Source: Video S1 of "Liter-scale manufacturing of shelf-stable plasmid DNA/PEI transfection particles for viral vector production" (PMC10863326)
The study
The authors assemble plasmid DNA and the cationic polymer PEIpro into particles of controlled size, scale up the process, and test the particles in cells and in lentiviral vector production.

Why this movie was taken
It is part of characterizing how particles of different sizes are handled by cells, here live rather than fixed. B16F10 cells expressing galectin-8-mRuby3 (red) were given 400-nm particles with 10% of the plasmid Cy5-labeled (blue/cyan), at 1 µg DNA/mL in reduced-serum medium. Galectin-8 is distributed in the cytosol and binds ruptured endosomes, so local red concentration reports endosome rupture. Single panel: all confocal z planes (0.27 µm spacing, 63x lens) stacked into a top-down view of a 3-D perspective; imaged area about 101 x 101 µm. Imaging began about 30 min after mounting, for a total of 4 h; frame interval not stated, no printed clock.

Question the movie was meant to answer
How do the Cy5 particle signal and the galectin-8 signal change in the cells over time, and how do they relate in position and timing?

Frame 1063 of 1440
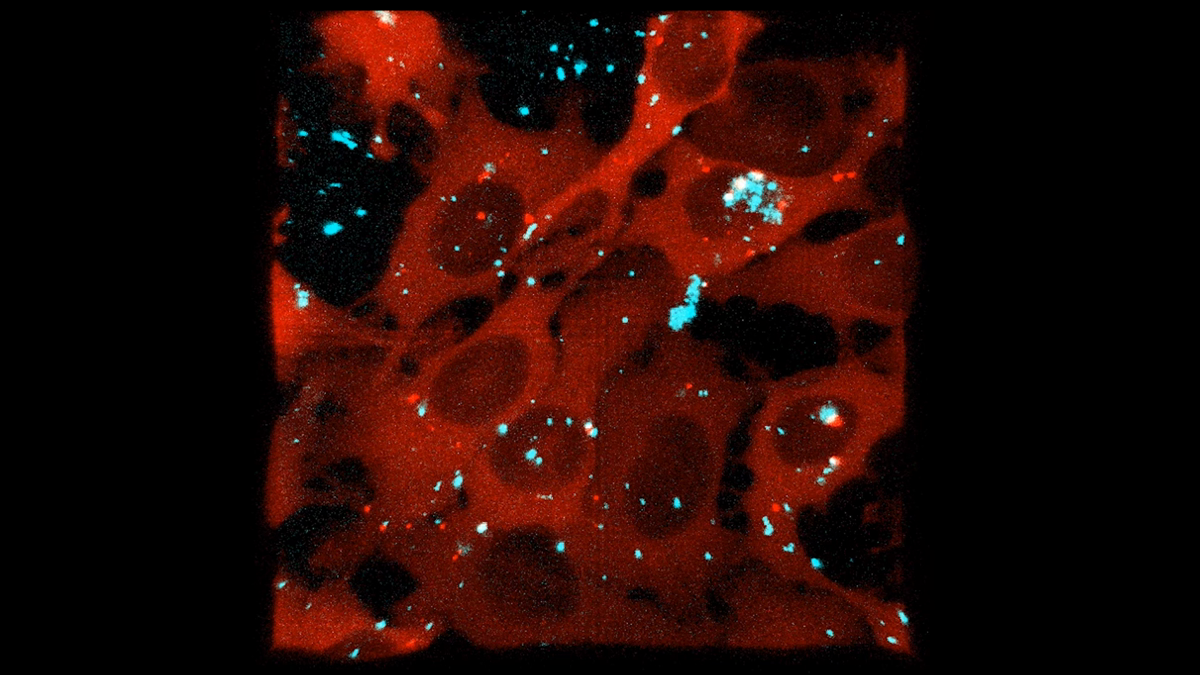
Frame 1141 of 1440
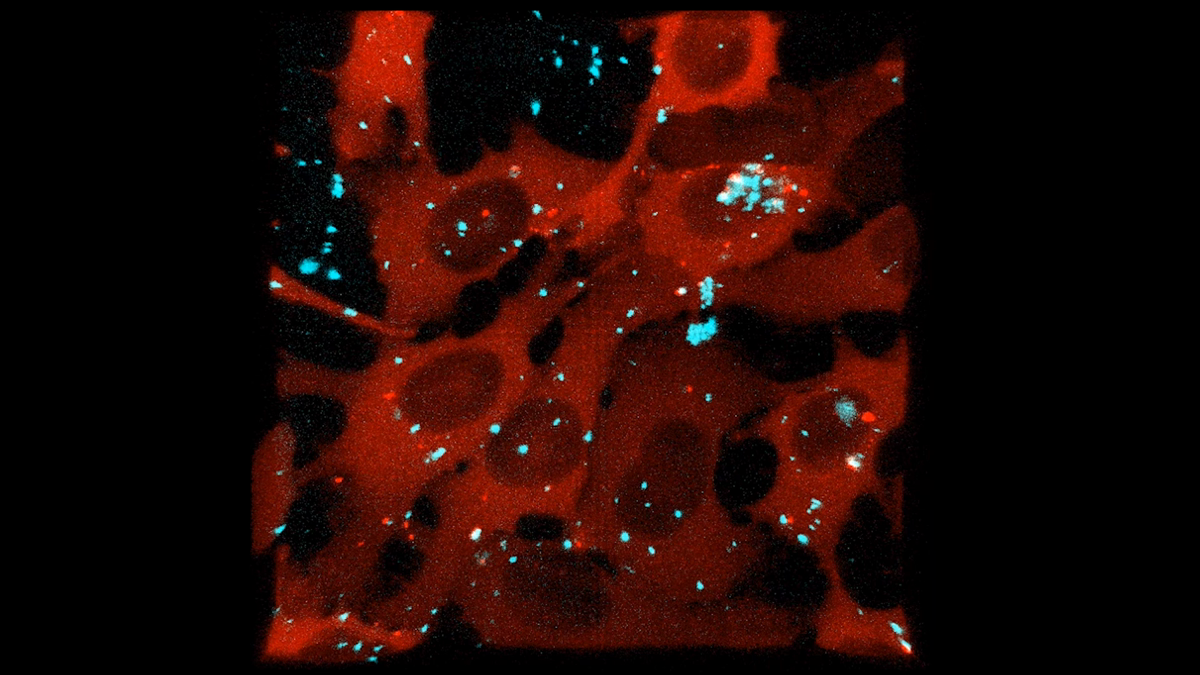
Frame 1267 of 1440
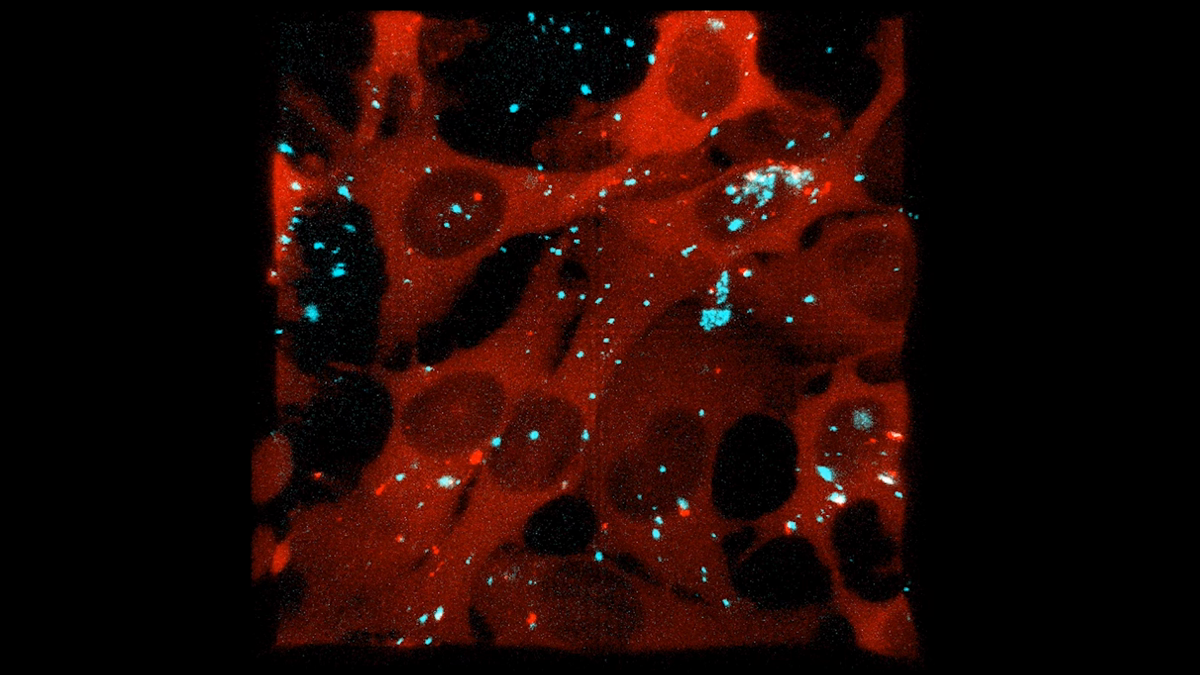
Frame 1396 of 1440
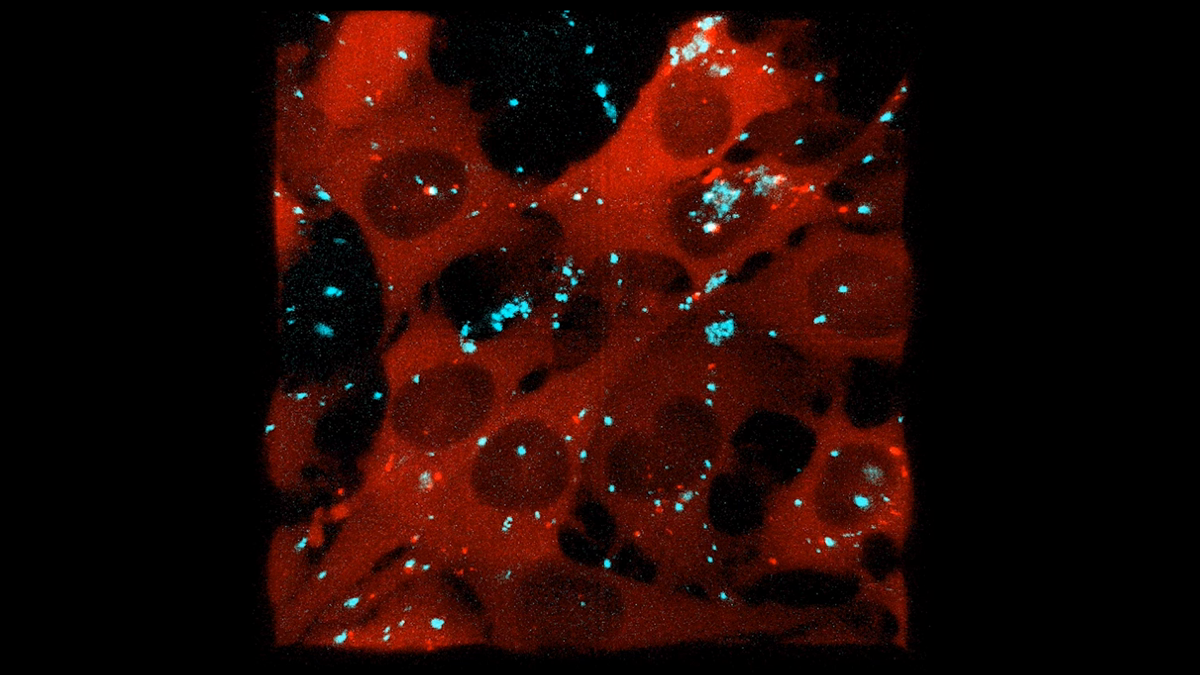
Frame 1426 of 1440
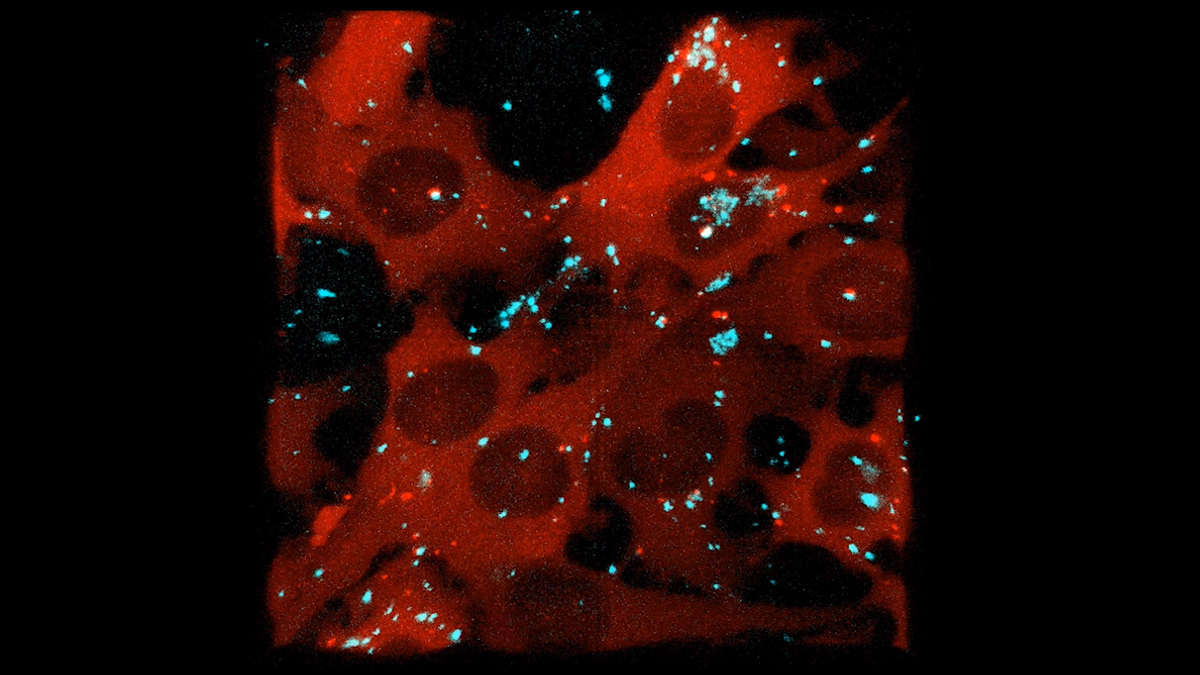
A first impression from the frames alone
An aggregate on apparently bare ground also becomes dimmer and grainy, without galectin-8. Seen: a bright compact Cy5 aggregate in the dark gap (1100-1141) looks paler and grainier as the neighbouring process touches or passes it (1181-1222). A pale grainy body remains in the gap, apparently the same one, after the process withdraws (1263-1426). It lies in ground without visible galectin-8. The notes took graininess inside cells as loosening after rupture. Inference: the same look can probably arise outside a ruptured endosome, through traction from the process, ageing in medium, bleaching, or lying at the edge of the imaged depth. This works as an internal control that weakens graininess alone as evidence of cytosolic decompaction.

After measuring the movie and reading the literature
One DNA-particle clump outside cells slowly fades
One clump of fluorescent DNA particles lying outside visible cells slowly lost about half of its light with no sign of a broken endosome, while most tracked neighbours stayed bright; why it faded was not tested.

The first reader saw a clump of labelled DNA particles, in a dark gap between cells, turn pale and grainy as a cell process passed, and proposed it as a control against reading graininess as release inside cells. The fading is real. The graininess, the link to the process and the strength of the control are weaker. The cause could not be tested: there are no raw stacks, cell-free wells or membrane stain.

The movie has 91 true time points. One object can be followed from t64 to t90. Its mean Cy5 falls from 184 to 131, its saturated pixels vanish and its integrated signal roughly halves, while its radius stays almost the same. The fall is nearly linear. It begins three to four time points before the process arrives and continues after it leaves, though steeper around contact. No galectin-8 gathers on it. Its fine-scale variation hardly changes in absolute terms, so the grain is mostly that of a dimmer, no longer saturated object.

Of ten ground tracks, eight stay bright and two fade: this clump and one faint spot. Only one steady neighbour covers the whole fade, and it is smaller. A few more dim ground spots do appear late, so bleaching is weakened rather than closed.

Height is the main doubt. Video S3 is the Z=10 plane of the same recording, and the clump's signal there comes and goes. Against an optical cause, a neighbour left that plane without dimming, spots in that plane are no dimmer in the stack, and the clump's brightness follows its Z=10 signal only weakly. Slow loosening or loss of DNA outside cells is the best reading, at about 50%, and is inferred.

As a control it cuts both ways. It suggests that slow Cy5 loss need not mean a ruptured endosome. But the one in-cell cargo measured, matching Fig 2F example 2, first grows from 153 to 422 pixels, then its core halves in brightness and its relative grain more than doubles. The outside clump dims without swelling. With one object on each side, this difference is a lead, not a rule.

The paper describes only in-cell dissipation and argues against z migration. The nearest other paper opened, PMC12217163, uses galectin-negative particles as a bleaching reference. What remains new is one clump in a saturated display movie, so interest is modest.

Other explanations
(1) Axial motion or rendering (tilt, depth shading, partial z-exit): about 25%. For: the Z=10 changes. Against: C2 leaves Z=10 between t69 and t72 (248 -> 19) yet stays at p95 255 in the stack; spots in Z=10 are no dimmer in the stack than others (median p95 245-248, n=282-407 spot detections per epoch, against 239-241, n=326-391); A's brightness follows its Z=10 signal only weakly after detrending (r=0.40). Not excluded for an object this large.
(2) Contact with the process, by traction or removal of material: about 10% as main cause. For: steeper fall around contact. Against: fade starts 3-4 points earlier and continues afterwards.
(3) Photobleaching or ageing of all particles: about 7%. For: late share of dim ground spots rises, median dips once. Against: 8 of 10 ground tracks steady.
(4) Rupture in a very thin, red-dim cell sheet: about 5%. Against: no galectin spot, ring red near gap background. No membrane stain, so not excluded.
(5) Two different aggregates: under 3% for t64-t90.

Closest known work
PMC10863326 (opened): same movie; Cy5 dissipation after in-cell rupture; extracellular aggregates not treated. PMC12217163 (opened, passages) is the nearest other paper: lipid-nanoparticle RNA with galectin-9, galectin-negative particles tracked as the bleaching reference, and disintegration inside endosomes. Same: a galectin-negative reference, and particles can come apart without cytosolic release. Different: carrier, and intracellular. Left as new: one live track of a pDNA/PEI aggregate fading outside visible cells. PMC6680926 (abstract only): heparin loosens chitosan particles with swelling. PMC2518865 (abstract only): virus particles travel on filopodia and retraction fibres. That extracellular polyanions can loosen polycation-DNA complexes is recalled, not tested; searches returned no live track of it.

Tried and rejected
- My 'C' control track: found to swap objects at t80; replaced by C1 and C2.
- My idea that A sits steadily above its neighbours: dropped, because C2 is itself in Z=10 at t69-71 and absent later.
- General bleaching or ageing: weakened by 8 of 10 steady tracks.
- Depth shading: tested on all compact spots and not found.
- Graininess as a stand-alone sign: mostly lost saturation.
- Large Cy5 patch at a cell edge as a second case: it dims (mean 203 -> 170, relative grain 0.07 -> 0.13) but splits and borders cells (ring red 40-76), so not a clean control.
- Video S3 as a replicate: same acquisition.

